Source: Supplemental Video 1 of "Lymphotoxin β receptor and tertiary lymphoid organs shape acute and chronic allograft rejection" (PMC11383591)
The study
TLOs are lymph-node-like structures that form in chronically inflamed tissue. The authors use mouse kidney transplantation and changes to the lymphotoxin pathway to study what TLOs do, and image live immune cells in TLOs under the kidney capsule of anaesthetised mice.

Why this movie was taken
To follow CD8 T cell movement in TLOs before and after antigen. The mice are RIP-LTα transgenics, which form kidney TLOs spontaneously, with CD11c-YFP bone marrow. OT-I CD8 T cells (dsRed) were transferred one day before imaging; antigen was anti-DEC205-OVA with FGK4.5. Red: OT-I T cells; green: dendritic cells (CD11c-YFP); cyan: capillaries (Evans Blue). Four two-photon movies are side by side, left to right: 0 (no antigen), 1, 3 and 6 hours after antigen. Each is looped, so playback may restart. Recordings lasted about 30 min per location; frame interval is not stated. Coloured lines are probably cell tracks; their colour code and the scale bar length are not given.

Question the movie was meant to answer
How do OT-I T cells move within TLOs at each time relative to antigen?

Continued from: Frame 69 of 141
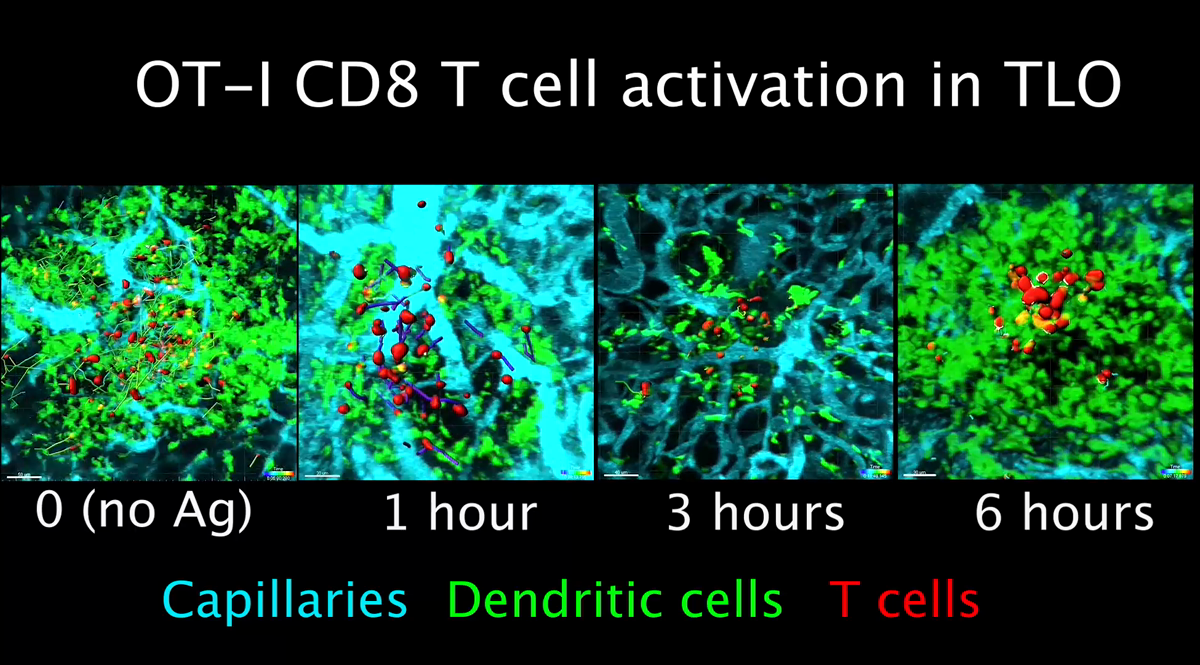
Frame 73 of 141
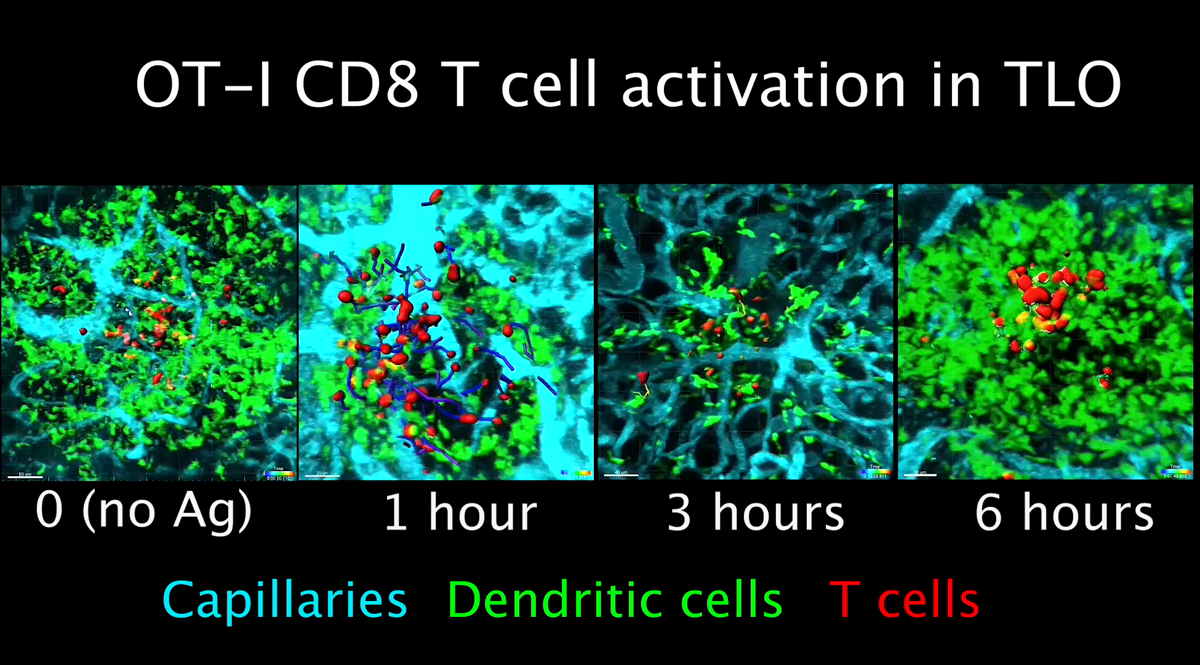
OT-I cells without antigen reach the end of their second pass still patrolling: cells below the large vessel keep regrouping, and the final tracks fan through the dendritic cell field. With the 50 µm scale bar, several paths span tens of micrometres within about 6.5 min, consistent with amoeboid scanning. The sudden loss of most T cells and all tracks is the loop restarting, since vessels and dendritic cells jump with them. Just one step of about 11 s later, a central cluster of OT-I cells appears almost complete. Crawling or recruitment could hardly assemble it that fast, so a change in imaged depth or detection is likelier, which weakens the recruitment I allowed for earlier.

At 3 h, the outlying cell leaves its resting place along a hooked track, covering about 14 µm in some 40 s, a pace near that of freely crawling naive T cells in lymph nodes [PMC6743022]. The pause it made was therefore brief, not arrest, while central cells shift only slightly. At 6 h, the main group still holds, consistent with stable antigen-dependent contacts. The 1 h panel repeats its early searching.

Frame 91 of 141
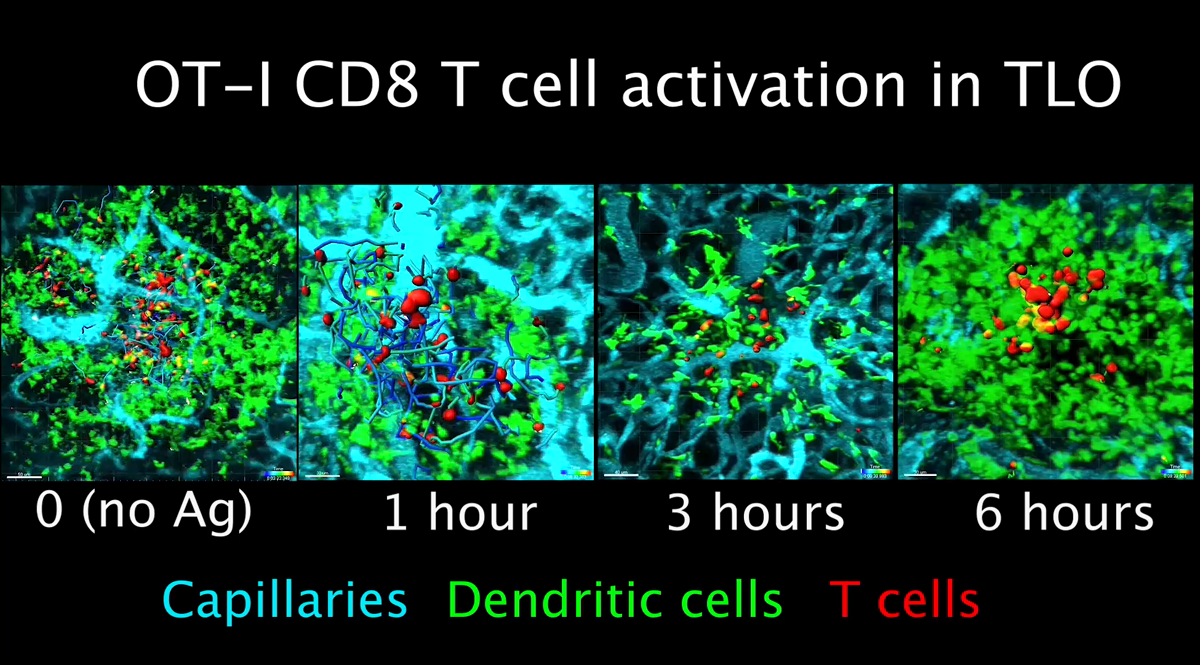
OT-I cells at 3 h after antigen can still crawl, so the restraint on the central cells looks local rather than a general loss of motility. The outlying cell travels on toward the T cell and dendritic cell centre, elongating as it goes and covering about 50 µm in 2 min with the 40 µm scale bar, or roughly 25 µm/min, while most central cells barely move. Chemokines or chance scanning could guide it; one cell cannot separate them. Its body disappears just before the loop restarts, probably through loss of detection.

That restart, after about 15 min of panel time, clears the tracks and shifts vessels and dendritic cells together. OT-I cells occupy the centre at both start and end, fitting retention with local rearrangement.

At 6 h there is no restart: the panel clock runs on past nine minutes, and vessels, dendritic cells and T cells continue without a jump while old track segments are erased. The main group keeps nearly the same arrangement throughout, which strengthens the case for stable antigen-dependent contacts. The 0 and 1 h panels replay earlier patrolling.

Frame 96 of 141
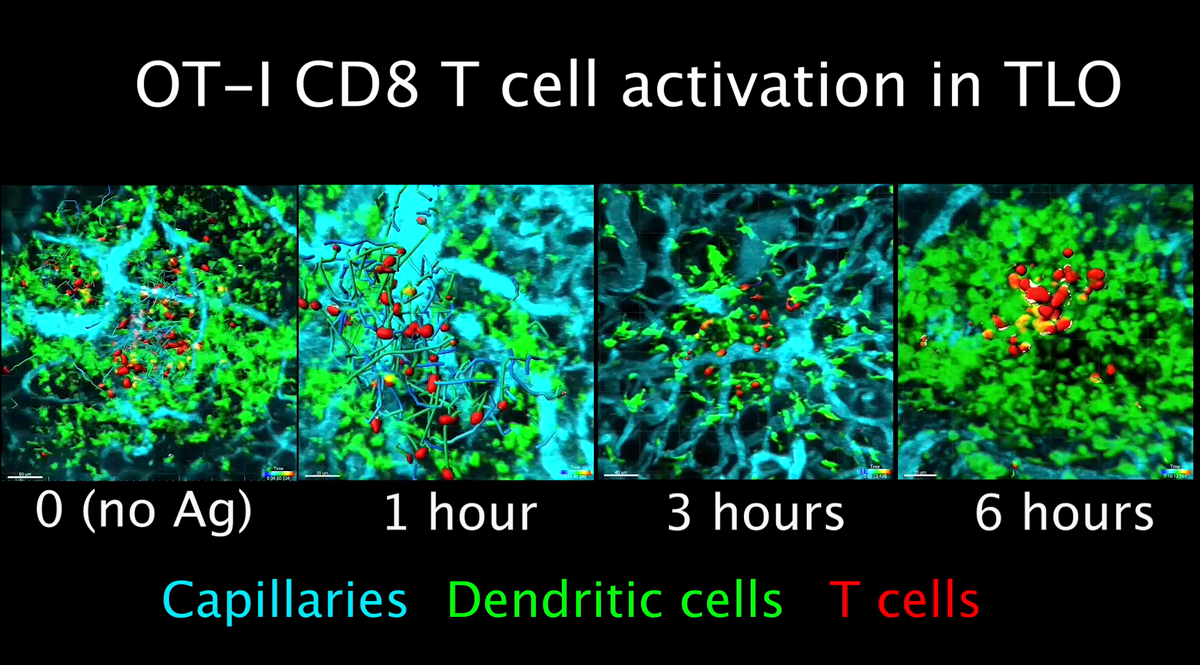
OT-I cells at 1 h after antigen are again searching the dendritic cell network, but this stretch replays the first pass, so it adds detail rather than independent support. Lower cells move step by step along lengthening tracks, one toward the bottom edge, as expected for amoeboid crawling. The central group behaves differently: its large body is present, disappears almost entirely in one step, then a row of cells reappears in nearly the same place. Cells could hardly crawl away and return so fast, so a brief change in imaged depth or detection remains likelier; the continuing tracks are better evidence for scanning.

Without antigen, the replayed central cells spread into separate groups. The 3 h panel is now replaying its opening, with central cells shifting only slightly. The 6 h panel is still on its first pass, about ten minutes in, and its main group holds, so here the restraint is new evidence rather than repetition.

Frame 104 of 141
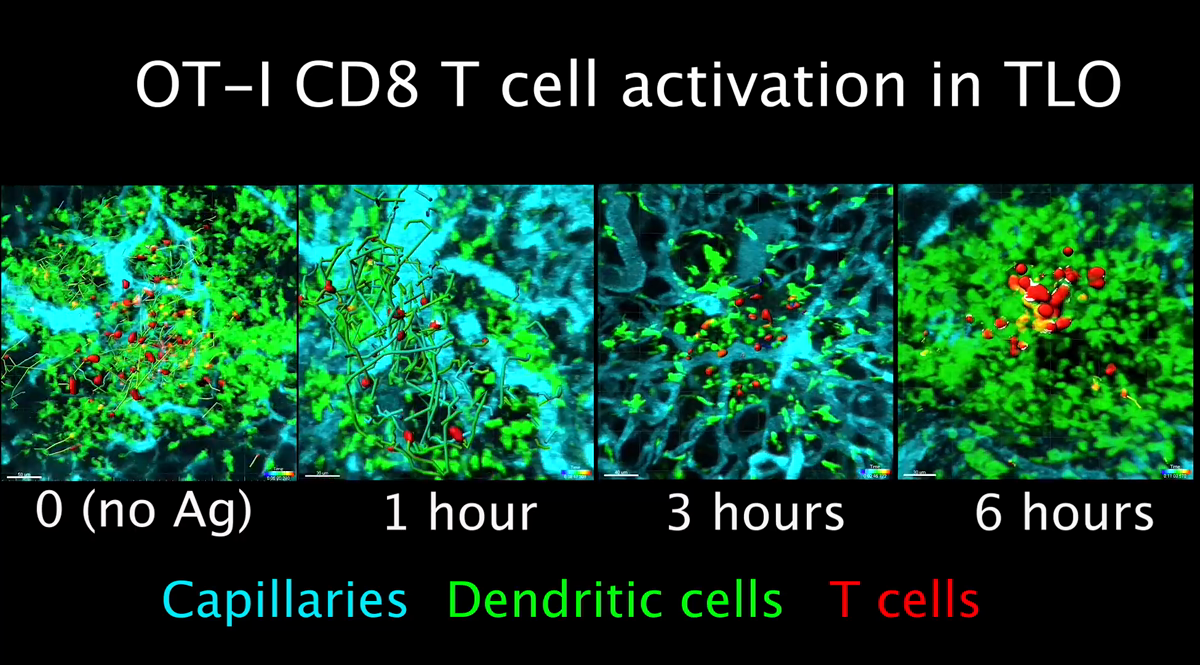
OT-I cells without antigen keep dispersing and regrouping, as expected for T cells that scan dendritic cells and let go when they find no peptide. The clump below the crossing vessel loosens step by step and its cells spread across the lower dendritic cell field. By the end, an elongated cell sits at the lower left edge beside newer, outward-running tracks, a shape typical of amoeboid crawling. This stretch appears to replay an earlier loop, so it illustrates patrolling rather than confirming it again.

At 1 h, also a replay, the central row tightens into one large body, then separates. Far fewer T cells remain visible by the end, but the large vessel dims too, and several cells gathered near the centre later in the first pass. Tissue drift or reduced detection therefore explains the drop better than exit or death.

At 3 h, central cells only shift slightly. At 6 h, the main group holds while tracks lengthen near an outlying cell, again suggesting local retention rather than general immobility.

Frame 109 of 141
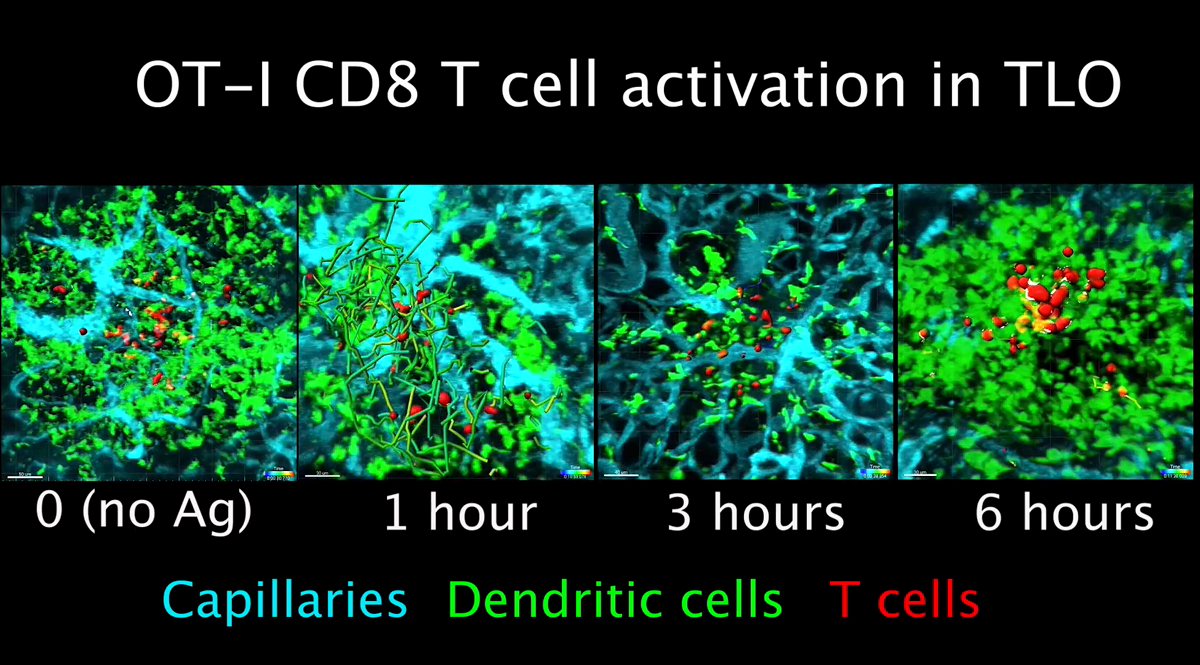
OT-I cells without antigen keep patrolling to the end of the recording. Cells below the large vessel change neighbours from step to step, and their tracks fan through the dendritic cell network with no lasting clump. The sudden loss of tracks and most T cells is again the loop restarting, since vessels and dendritic cells jump too. The central cluster then reappears in one step, exactly as before, so it is replayed footage and not a second gathering. Compared with that cluster, the cells at the end occupy a broader field, consistent with scanning and release, although drift in depth could contribute.

At 1 h, also a replay, more OT-I cells become visible, with some near the centre and a loose row among the lower tracks. This quick recovery supports my view that the earlier drop was lost detection rather than exit or death.

At 3 h, central cells shift only slightly. At 6 h, the main group holds, still consistent with antigen-dependent retention.

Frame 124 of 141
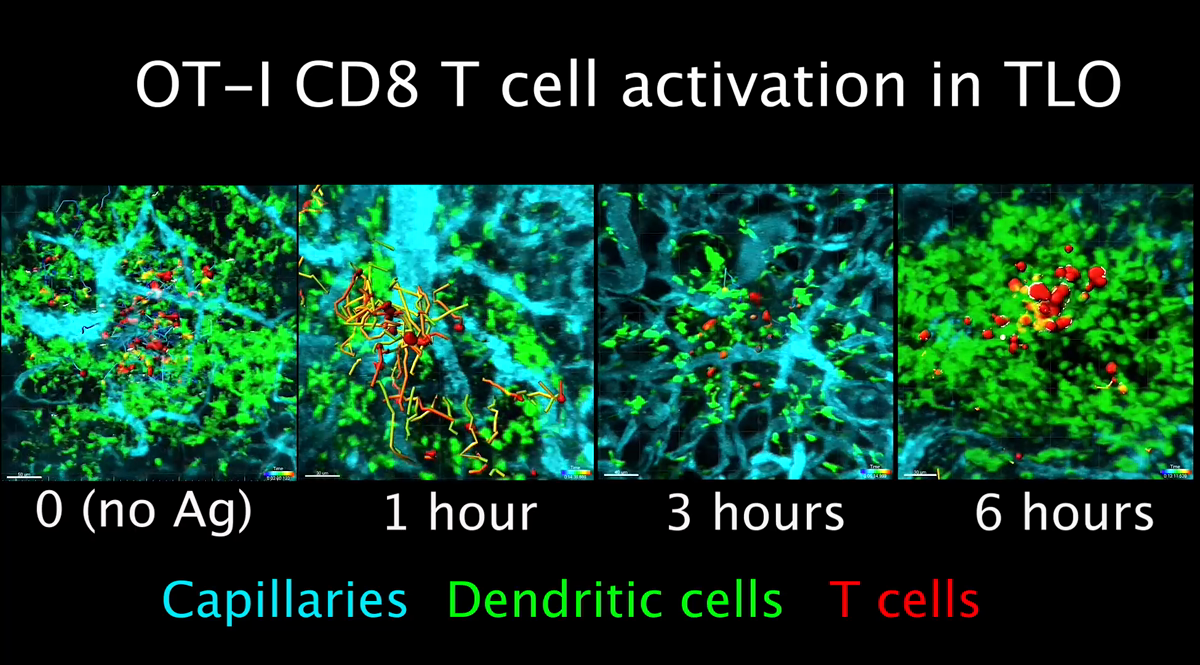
OT-I cells at 1 h after antigen are searching quickly but locally. Several gather below the large vessel, trade neighbours, and then a different set assembles there, while newer tracks tangle around that spot and the nearby dendritic cells. Others take straighter runs through the lower field. This is a replay, but the panel clock appears to advance only about three and a half minutes, and recent paths span tens of micrometres if the bar reads 30 µm. That implies roughly 10 µm/min, a pace typical of naive T cells crawling in lymph nodes, although tissue drift adds error. Older tracks are being erased, so the shrinking track field does not mean cells have left. Local turning probably reflects chemokines or brief peptide contacts.

Without antigen, the replayed cluster spreads, briefly regroups low in the dendritic cell field and disperses again. At 3 h, fewer central cells remain visible, but without outward paths, so lost detection is likelier than exit. At 6 h, the main group barely shifts, still fitting antigen-dependent retention.

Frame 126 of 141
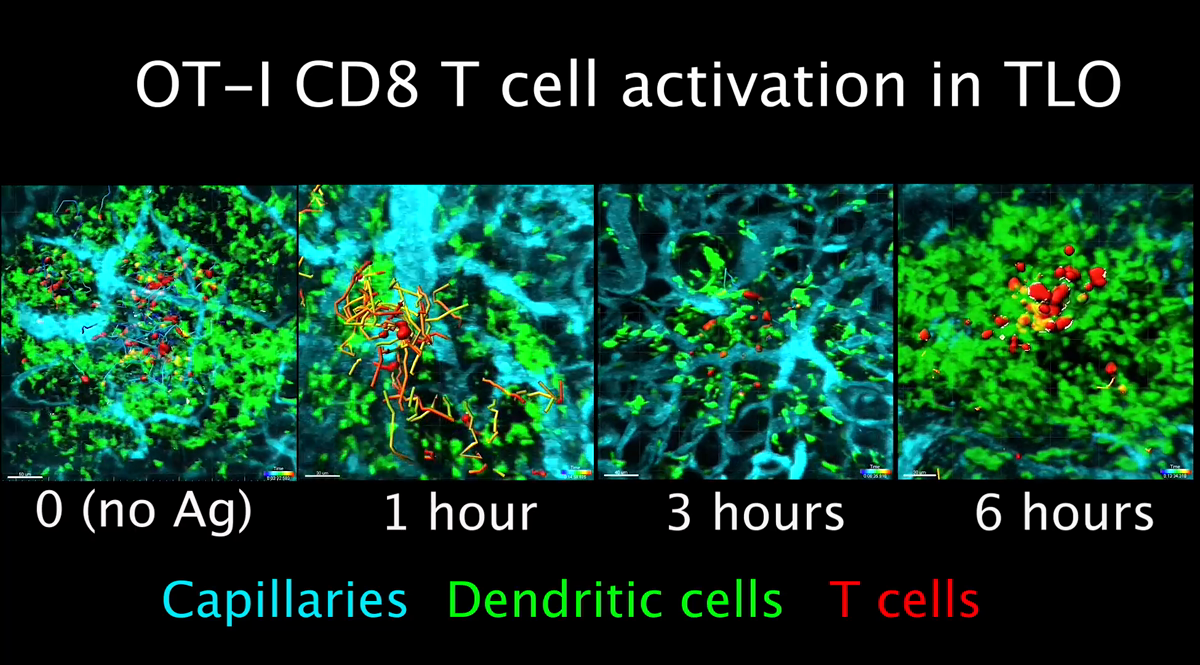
OT-I cells at 1 h after antigen are still shifting locally beneath the large vessel, where the group tightens into a more compact set near the vessel's left side. This replays the end of the first pass. The panel clock advances only about 14.5 s per step, so a cell crawling at my estimated 10 µm/min would move just 2-3 µm, less than its own width, between frames. The cells at the right-hand tracks, which vanish in one such step, must therefore have been lost from detection rather than crawled away.

Some apparent partner changes over so short a time may be surfaces splitting or merging. Longer tracks remain the stronger evidence for scanning.

Without antigen, also a replay, cells regroup among dendritic cells, partly through changing detection. At 3 h, central cells barely move over about 20 s, and at 6 h the main group holds over about 13 s; seconds of stillness alone prove little.

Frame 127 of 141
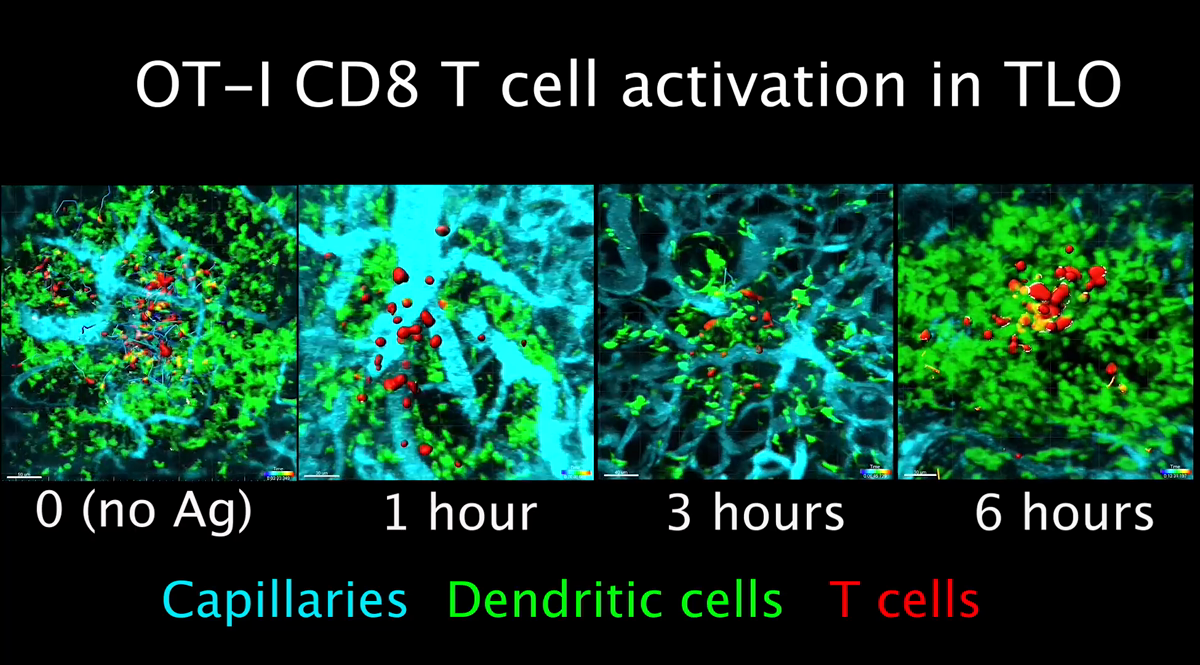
The OT-I cells at 1 h after antigen have not rejoined the large vessel; the recording has looped a second time. Tracks vanish, the panel clock goes from about 15 minutes to zero, and T cells, dendritic cells and bright vessels all return together to their opening positions. No crawling, recruitment or blood-borne arrival could do that in one step.

The clock does add something: this panel seems to cover about 15 minutes of tissue time, not the roughly 30 quoted for recordings. Within that window, T cells produced a tangle of bent paths about 100 µm across beneath the vessel, plus separate runs in the lower dendritic cell field. That supports active local scanning, probably guided by chemokines and brief dendritic cell contacts, but it cannot show whether the same cells arrested later.

Elsewhere, OT-I cells barely change in this single step: patrolling without antigen, restraint at 3 h and the held group at 6 h gain no new evidence.

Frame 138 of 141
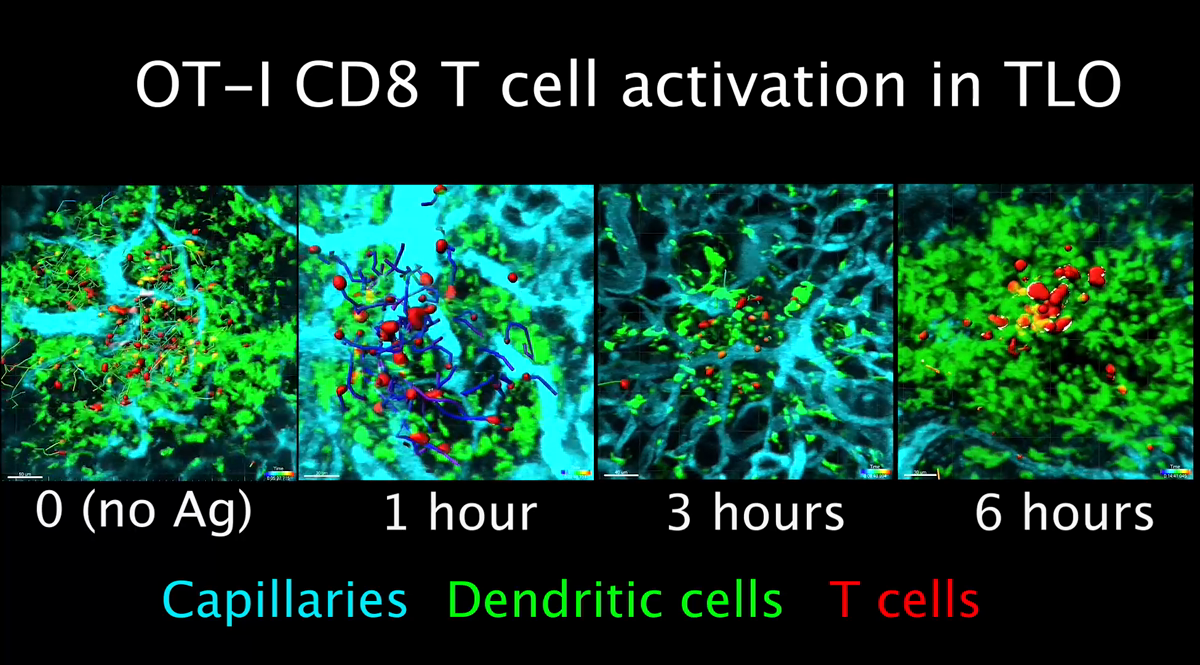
The OT-I cells at 1 h after antigen are again fanning out through the dendritic cell network. This replays the opening of the recording, so it refines the pace rather than adding independent support. Tracks grow outward over about 2.7 min, some hooked and others nearly straight. Two cells run one behind the other along nearly the same path through the lower field, each covering about 40-50 µm in little more than a minute if the bar reads 30 µm, or just over 30 µm/min. That is well above my earlier 10 µm/min and above the average of naive T cells in lymph nodes, 12-15 µm/min [PMC6743022], so it is probably a burst; swapped identities could exaggerate it. Cells that fast are not under a durable stop signal. Their shared route may follow a stromal strand, which is not labelled here.

Without antigen, also replayed, the central cells disperse through the lower dendritic cell field. At 3 h, another replay, an outlying cell enters at the left edge and crawls inward while central cells only shift slightly. At 6 h, still on its first pass, the main group holds, consistent with stable antigen-dependent contacts.

